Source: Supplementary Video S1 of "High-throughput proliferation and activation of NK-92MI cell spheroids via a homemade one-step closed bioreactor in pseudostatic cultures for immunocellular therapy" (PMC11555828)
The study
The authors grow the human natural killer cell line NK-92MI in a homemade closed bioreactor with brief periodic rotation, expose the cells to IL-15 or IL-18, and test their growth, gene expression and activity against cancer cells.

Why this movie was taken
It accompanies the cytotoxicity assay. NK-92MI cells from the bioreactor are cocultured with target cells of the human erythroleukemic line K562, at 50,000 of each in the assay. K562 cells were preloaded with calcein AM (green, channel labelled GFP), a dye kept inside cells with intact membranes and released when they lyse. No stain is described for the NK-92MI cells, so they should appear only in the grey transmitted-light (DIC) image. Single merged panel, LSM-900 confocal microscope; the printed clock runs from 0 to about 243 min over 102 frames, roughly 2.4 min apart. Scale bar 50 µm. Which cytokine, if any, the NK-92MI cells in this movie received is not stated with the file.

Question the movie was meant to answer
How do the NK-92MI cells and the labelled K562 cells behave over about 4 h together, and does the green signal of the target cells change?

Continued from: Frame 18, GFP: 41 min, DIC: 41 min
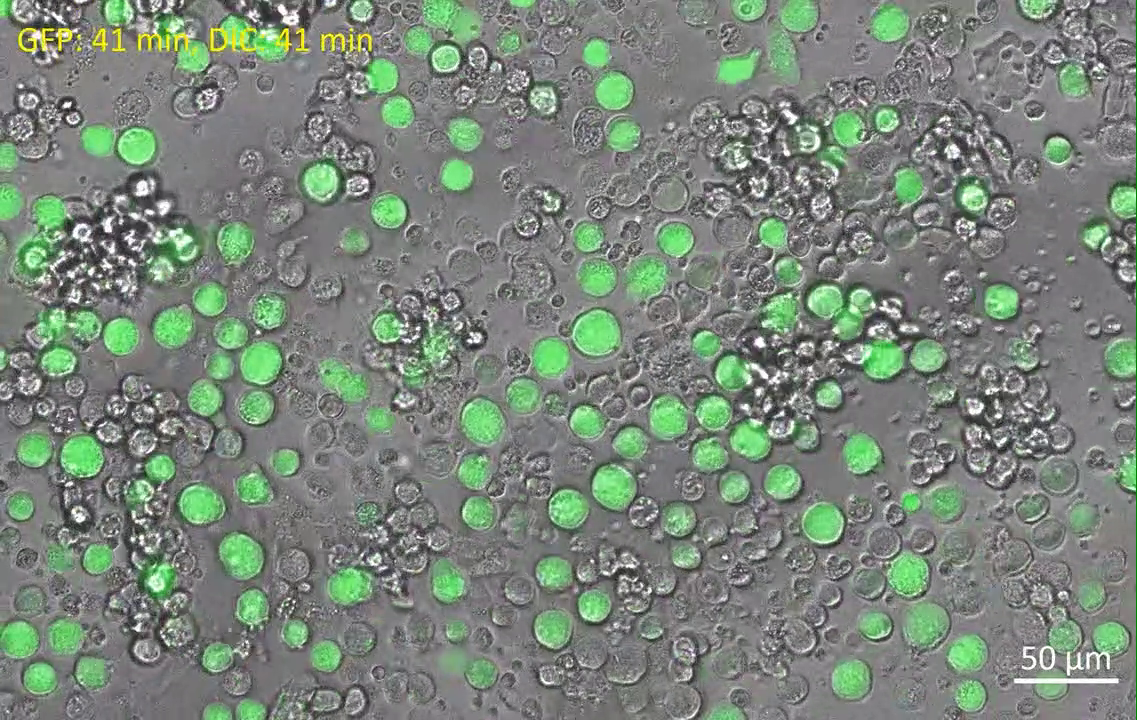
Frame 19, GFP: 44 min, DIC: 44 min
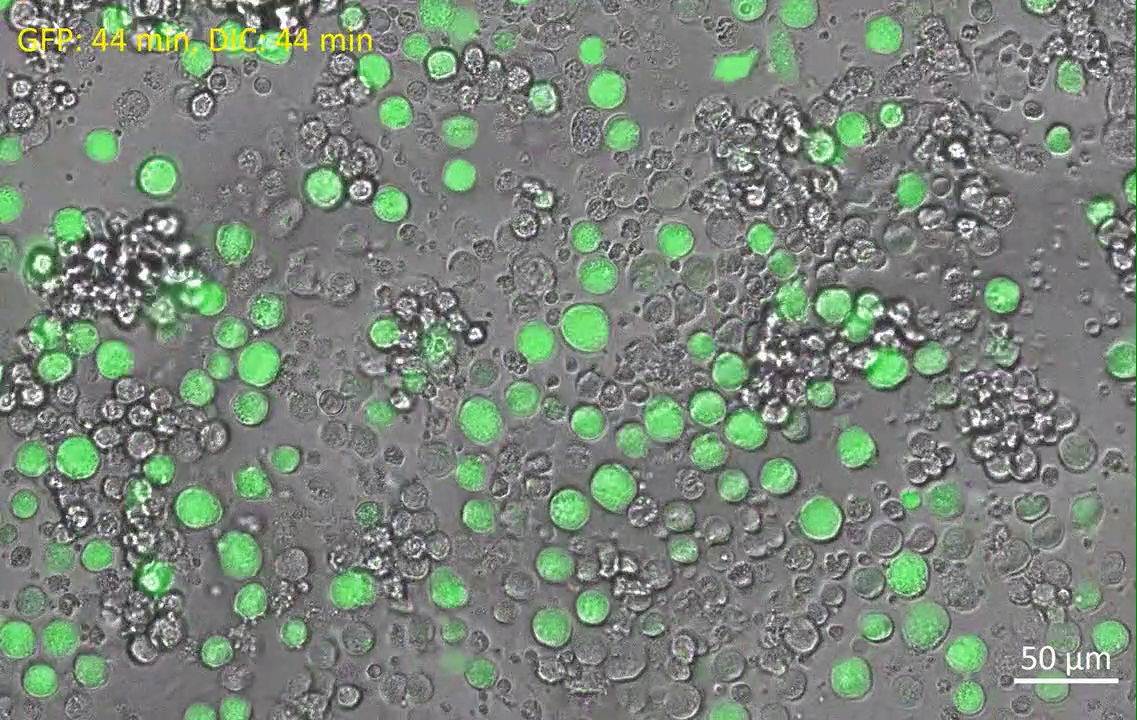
K562 cells keep losing membrane integrity, and several fail within this single step. Below the large left clump, a round target well filled at 41 min has only a faint calcein patch in its place, while neighbours just beyond stay bright. Rupture after a hit from the adjoining presumed NK-92MI cells is plausible, though displacement beneath the shifting clump is possible. To its right, an irregular pair of labelled bodies loses nearly all dye, and a dim target above them fades into a pale body, probably finishing a leak already under way. In the loose central group, a patchy target becomes faint and grainy beside a bright partner, with no obvious killer attached.

The left clump's edge now reaches another still-filled K562 cell, giving killers a new possible contact. Near the upper-right clump, a bright target disappears without a clear corpse, so it may have lysed or moved away. The bright trio still retains calcein.

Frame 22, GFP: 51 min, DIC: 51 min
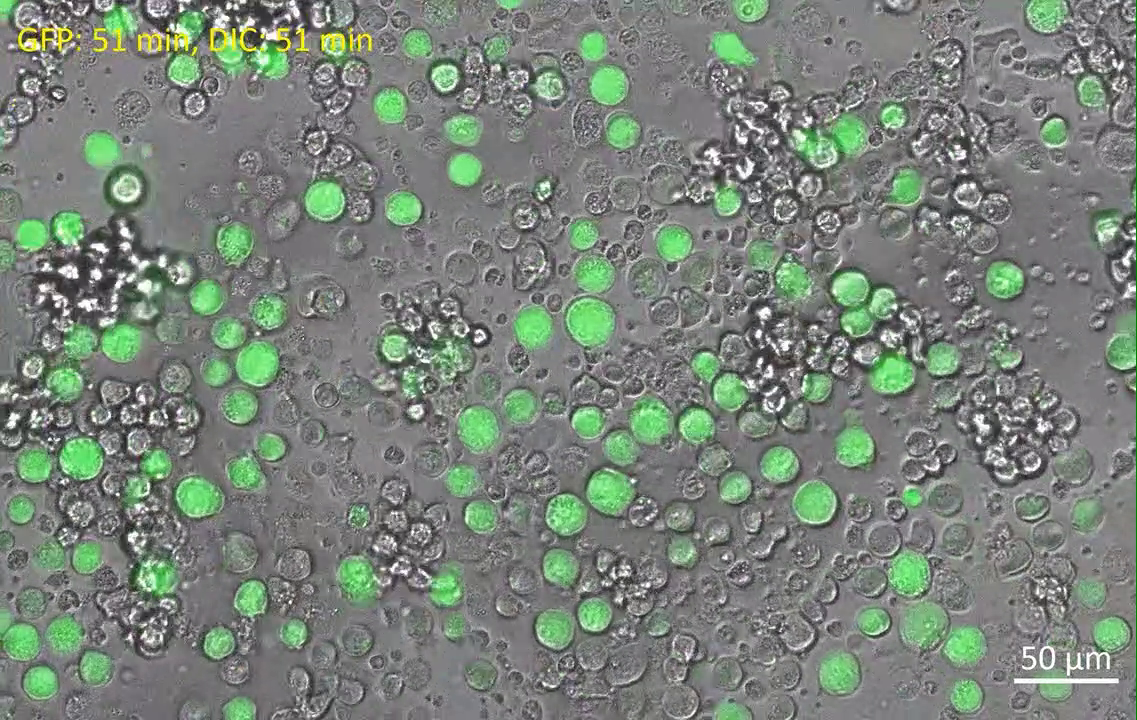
K562 membrane failure continues, with two clear examples of how abrupt it is. In the lower left, a large target full of calcein at 44 min, with an indistinct body at its upper edge, is a pale, grainy ghost by 46 min. A corpse left in place points to rupture, not drift. Farther up, another K562 cell shifted toward the lower left clump while still filled at 48 min, and by 51 min an almost unlabelled body sits against that clump. Contact with presumed NK-92MI cells fits perforin-mediated lysis, although the target could have been hit earlier. Below the right-centre clump, two more targets have become faint while close neighbours stay bright.

The presumed killers are also regrouping: the upper-right clump has drawn into a denser, more raised pile, probably through crawling and adhesion. Above the large left clump, a labelled target has moved toward it and looks like a pale ring with a dark halo, probably because it has lifted out of focus; its weaker calcein signal there need not mean loss.

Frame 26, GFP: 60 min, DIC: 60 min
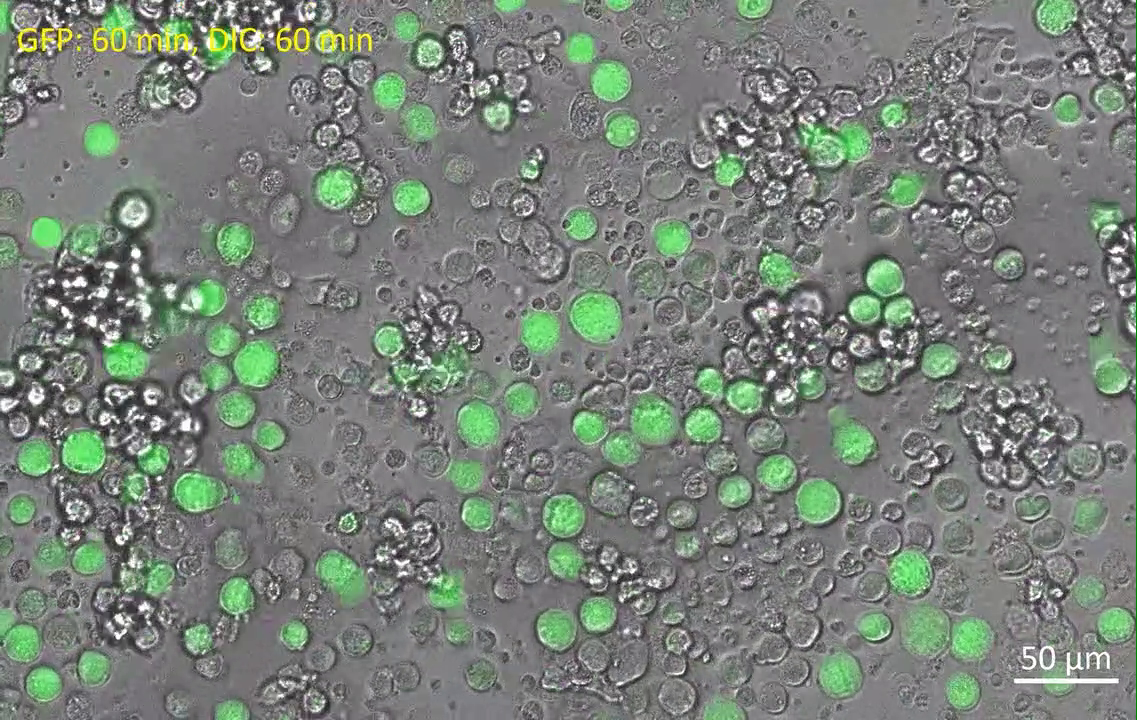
K562 membranes are still failing one cell at a time, including in targets with no killer attached. A nearly solitary target in the upper centre lost most of its calcein by 53 min, and another near the right clump emptied by 56 min. Two bright cells in the loose central group then became grainy bodies between 58 and 60 min, beside neighbours that stayed filled. NK cells can detach before a target ruptures, so earlier hits are possible, but so is damage unrelated to killers.

Contact-linked lysis is more plausible for the target beside the right-centre clump, which emptied by 58 min. The bright trio there has packed into a triangle and keeps its dye, so exposure to the same clump has unequal outcomes.

The large left clump has extended an arm of cells, probably by crawling and adhesion, onto a K562 cell that remains filled. The target lifted above this clump is still pale and refractile; at that height its weak calcein signal cannot separate dye loss from being out of focus.

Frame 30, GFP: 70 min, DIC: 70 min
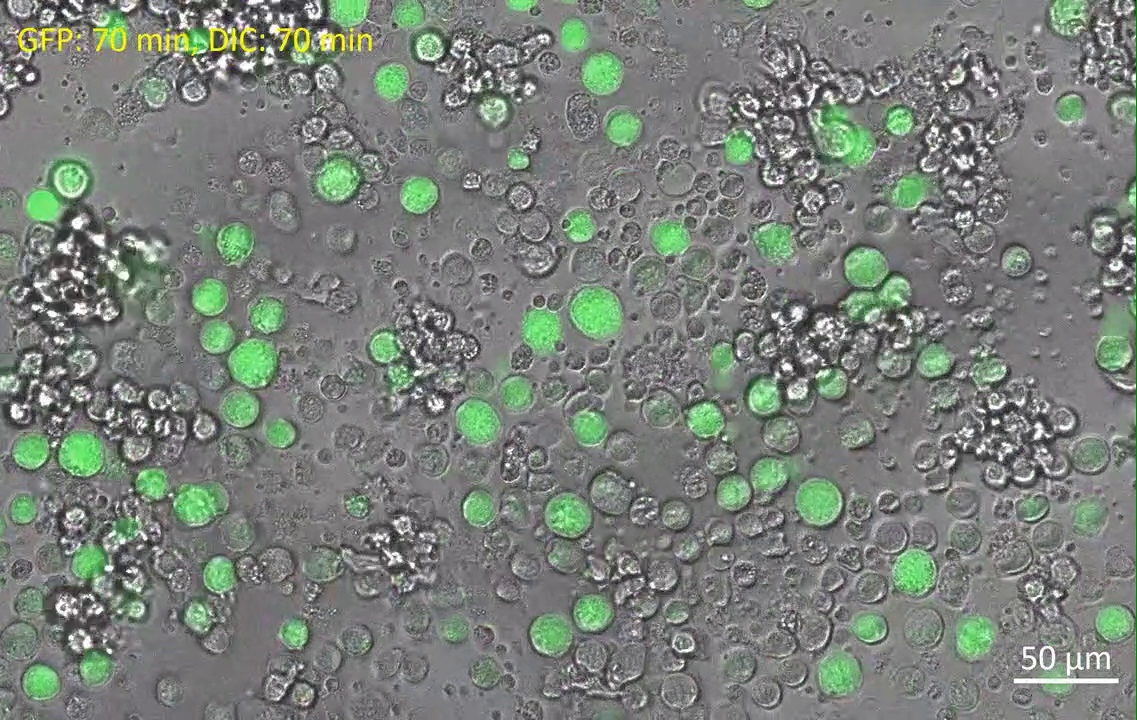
K562 cells keep losing their membrane barrier in single steps. The clearest case lay against the large left clump: this target was well filled through 68 min, then was a pale body by 70 min while neighbours stayed bright. Contact with presumed NK-92MI cells fits perforin-mediated rupture. In the central group, a large target and its smaller neighbour both emptied between 63 and 65 min, beside a few unlabelled cells. One of these cells is elongated and had its pointed end on a third, filled target at 63 min; by 70 min it lies spread over that target's edge, as a crawling NK-92MI cell settling into a contact would. The third target still holds its dye. Two others, right of the left clump and beside the lower clump, became grainy at about 68 min after carrying blurred lobes of calcein, perhaps large blebs of injured cells.

Contact does not always lead to prompt rupture. The left clump's arm drew back from its K562 partner by 63 min, yet that cell remains filled. The right-centre trio is now deformed as clump cells press onto it, probably by crawling; its members still hold dye, although one has begun to dim.

The target lifted above the left clump brightened again while drifting away, so it had kept its calcein.

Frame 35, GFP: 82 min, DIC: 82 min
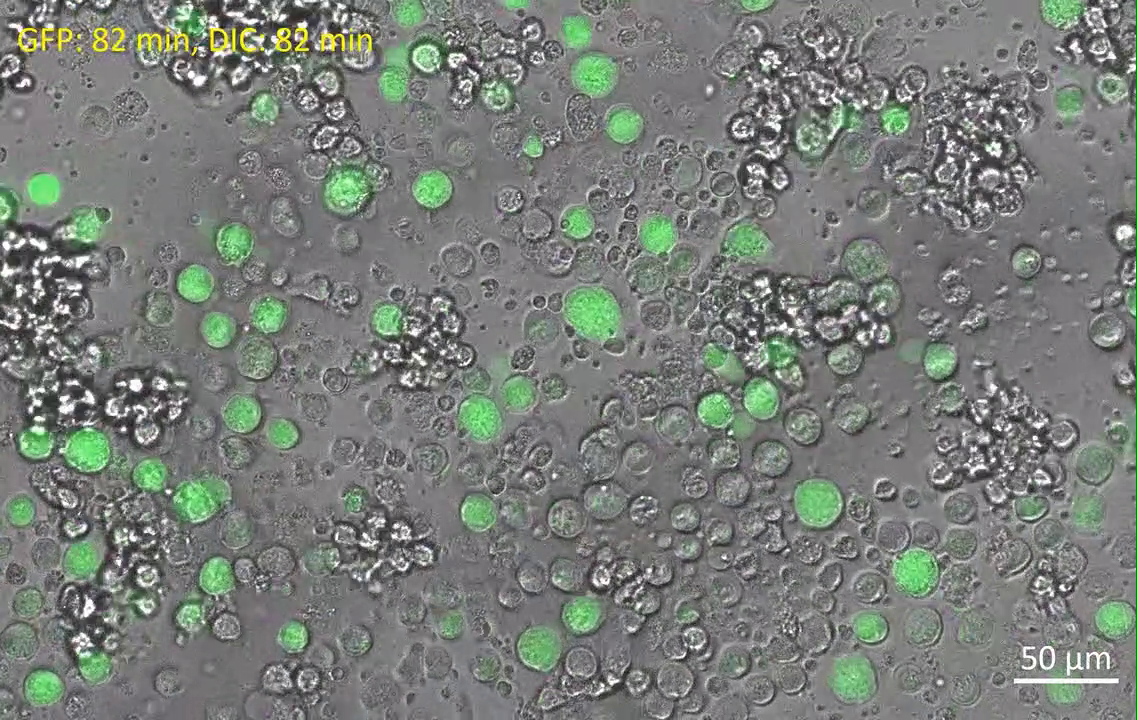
One K562 cell now ruptures under a visible attacker. In the loose central group, the unlabelled cell that had settled on a small target stayed pressed over its upper edge, first drawn out and then capping it. The target kept its calcein through 80 min and was empty at 82 min, with the unlabelled cell still on the corpse. At least 19 min of contact followed by one-step loss fits perforin delivery by an NK-92MI cell, though granule release is not visible.

The trio at the right-centre clump failed differently, after more than an hour beside presumed killers. All three faded together over about 68–80 min and ended as pale bodies. Elsewhere NK-killed targets lose calcein either almost at once or by a partial drop and slower leakage [PMC2980494], so smaller membrane damage is plausible here.

Other targets fail without an obvious attached killer. In the central pair, the smaller cell emptied by 72 min while its large partner stayed filled, and a lower-central target became a ghost by 75 min. Right of the left clump, a large K562 cell was bright at 80 min but pale at 82 min, beside filled neighbours, so rupture again fits better than bleaching.

The left clump's arm has drawn in, the row of unlabelled cells beneath it has rounded into a compact knot, and the upper-right clump has tightened, probably through NK-cell adhesion and crawling.

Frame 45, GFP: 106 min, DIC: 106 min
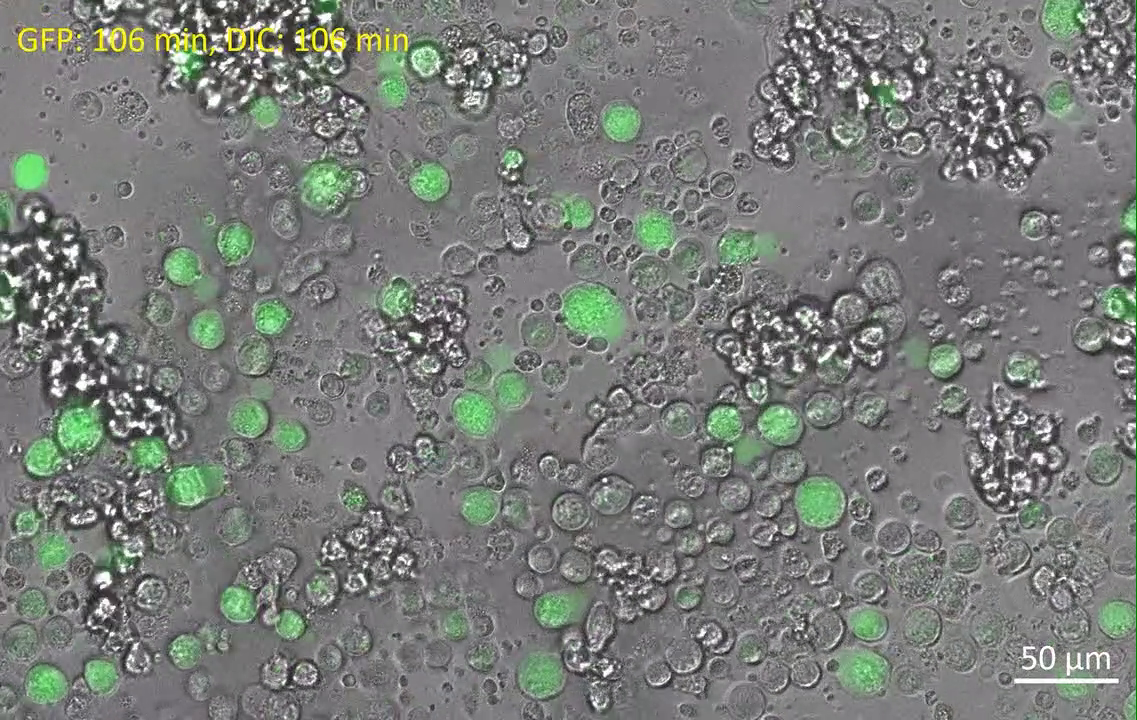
K562 cells are still losing membrane integrity one by one, while many survivors hold their dye. The clearest loss is a large target at lower right, away from the clumps: it stayed filled through 101 min, then was a pale, grainy body by 104 min beside bright neighbours. With no killer evident on it, an earlier hit or unrelated damage is possible. At the upper tip of the left clump, another target dimmed and blurred by 89 min and left only a pale body by 94 min. Its contact with presumed NK-92MI cells makes perforin-mediated rupture plausible.

The left clump has joined with the compact knot below it into a continuous arm, probably through crawling and adhesion, and now presses on a large K562 cell that remains filled. Below it, another target carries a blurred, calcein-bearing lobe that has become more prominent. If this is a bleb, its membrane is still sealed, so injury can precede leakage. An overlapping cell at another height could look similar. The calcein patch in the right-centre clump has also gone, through lysis or displacement as that clump compacted.

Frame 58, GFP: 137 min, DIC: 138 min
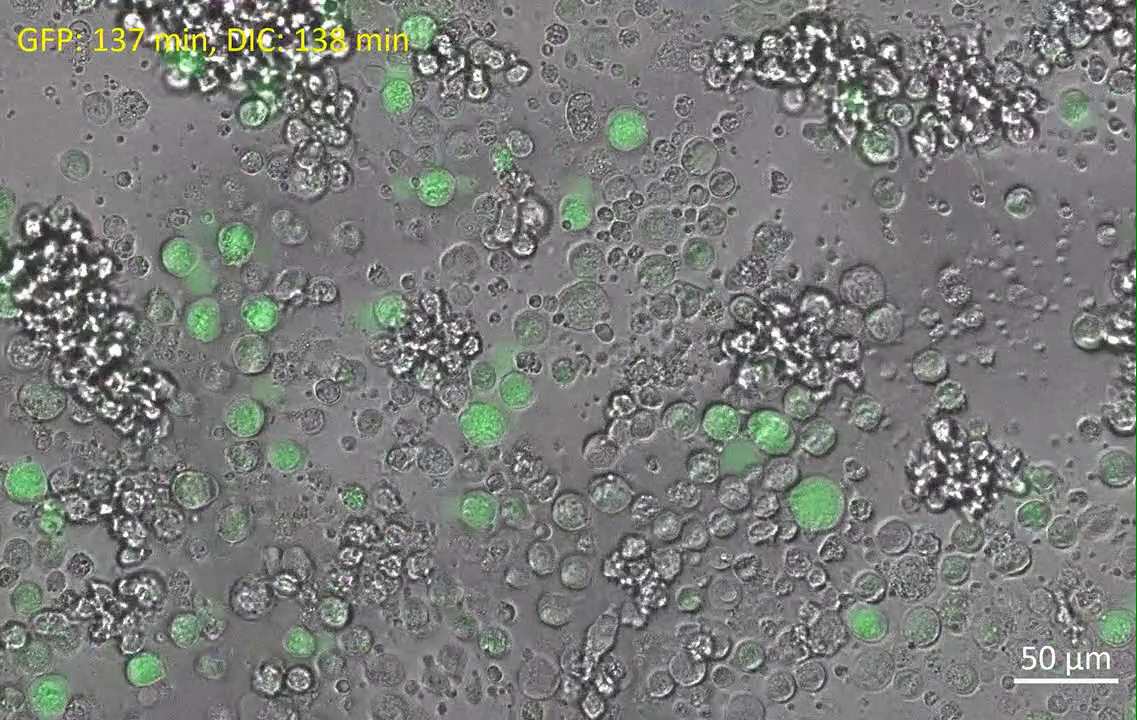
K562 membrane failure keeps thinning the survivors in most neighbourhoods, still one abrupt rupture at a time. The large central target that outlasted its partner emptied between 108 and 111 min, leaving a grainy ghost. A target in the upper left, touching unlabelled cells, failed in the same step.

At the left clump, the large K562 cell pressed by presumed NK-92MI cells blurred at 111 min, looked filled again by 116 min, then lost most of its dye between 118 and 120 min. Perforin-mediated lysis after prolonged contact is plausible. The lobed target below kept its dye until 128 min, then body and lobe emptied together by 130 min, leaving a clear blister on its side. That supports a true bleb sharing the cell's cytosol, rather than an overlapping cell.

The two upper-right clumps have merged, probably through NK-cell crawling and adhesion. Several targets below the right-centre clump stay filled, so general bleaching cannot explain the losses.

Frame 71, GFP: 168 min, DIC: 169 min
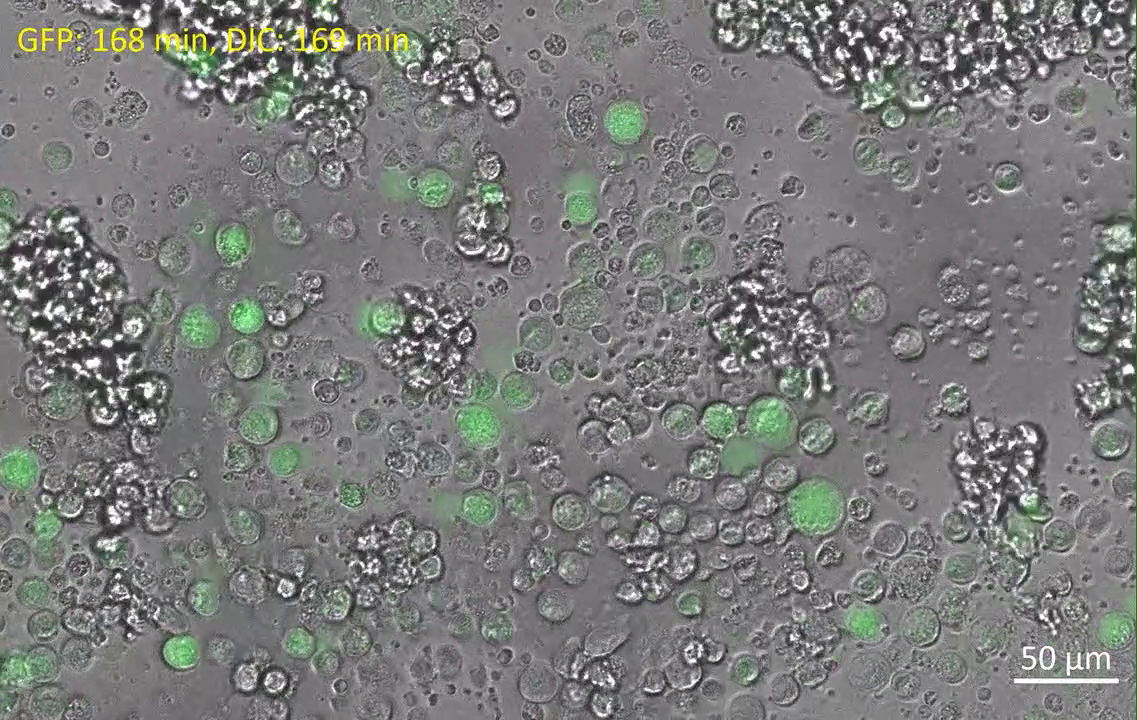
K562 membranes still fail abruptly, but most of the survivors that can be followed get through this half hour with their dye. The clearest loss is in the group beside the large left clump: one target was filled at 137 min and a grainy ghost by 140 min, while three close neighbours stayed bright. No killer is obvious on it, so an earlier hit or unrelated damage remains possible. A lower neighbour fades more gradually and keeps some calcein, which could be slow leakage or a change of height.

Small unlabelled cells have touched one bright member of this group since about 142 min, without rupturing it. The right-hand clump has moved onto a labelled target that became irregular by 147 min and now shows only diffuse calcein, consistent with injury or being covered by cells.

The upper-right clump has spread into a broad sheet, probably by NK-cell adhesion and crawling. Clumping may leave fewer killers free to reach isolated targets. The right-centre survivors have barely changed shape. Long-lived targets have nevertheless dimmed slowly, typically to about two-thirds of their early signal, as slow leakage or bleaching would do; the one-step ruptures stand apart from this drift.

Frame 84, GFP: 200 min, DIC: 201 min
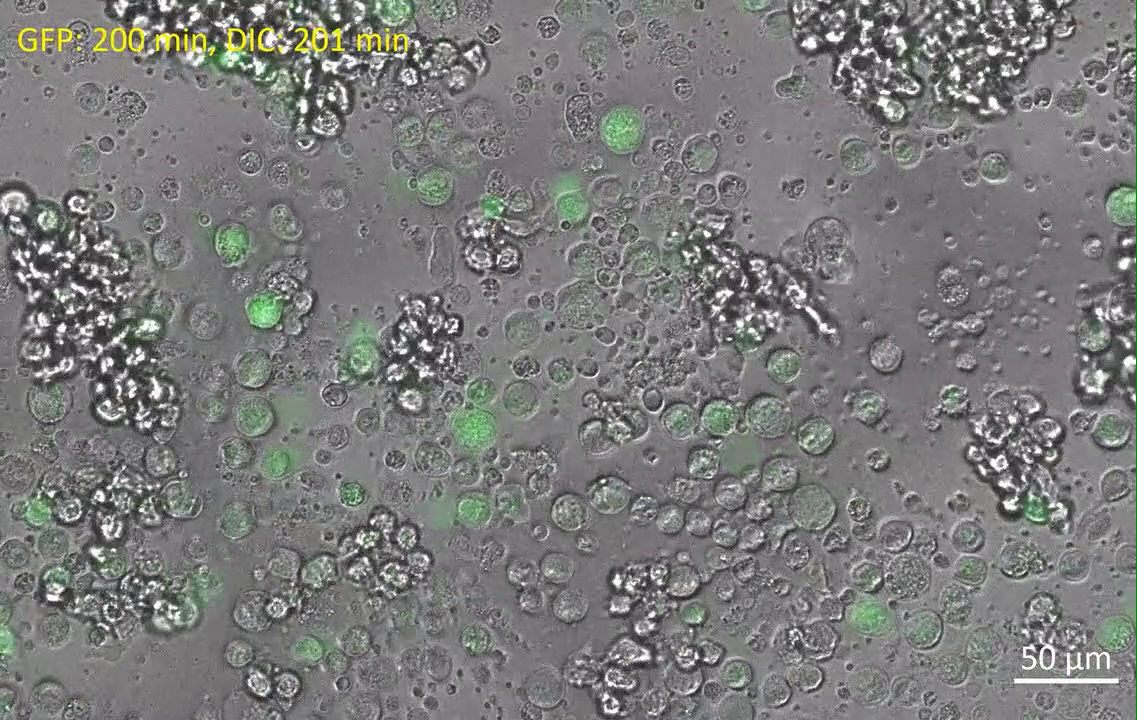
The lull is over: K562 cells that had outlasted hours of coculture are again losing their membrane barrier in abrupt steps. Near the left clump, one target was filled at 168 min and a ghost by 171 min, yet its bright companion still holds dye with unlabelled cells pressed against it. Among the right-centre survivors, the largest emptied between 173 and 176 min, and its upper neighbour mainly between 190 and 195 min, both leaving pale bodies. No killer is evident on either.

The most conspicuous contact has not been shown to end in lysis. At lower left, a thin process from a knot of unlabelled cells, presumably NK-92MI, held a bright target and stretched as the two moved apart. By 185 min the target was turning refractile, and by 188 min it sat raised against the edge of the knot. The killers probably hauled it up out of the focal plane, so its weaker signal there does not show rupture; a second, dimmer target also overlaps. In other NK cells, activated killers sometimes drag targets after the tight phase of contact has ended [PMC3945532].

Beside the next clump, another target turned irregular and diffuse by 195 min, through injury or a change of height. The upper-right sheet has drawn back into compact masses, probably through adhesion and crawling.

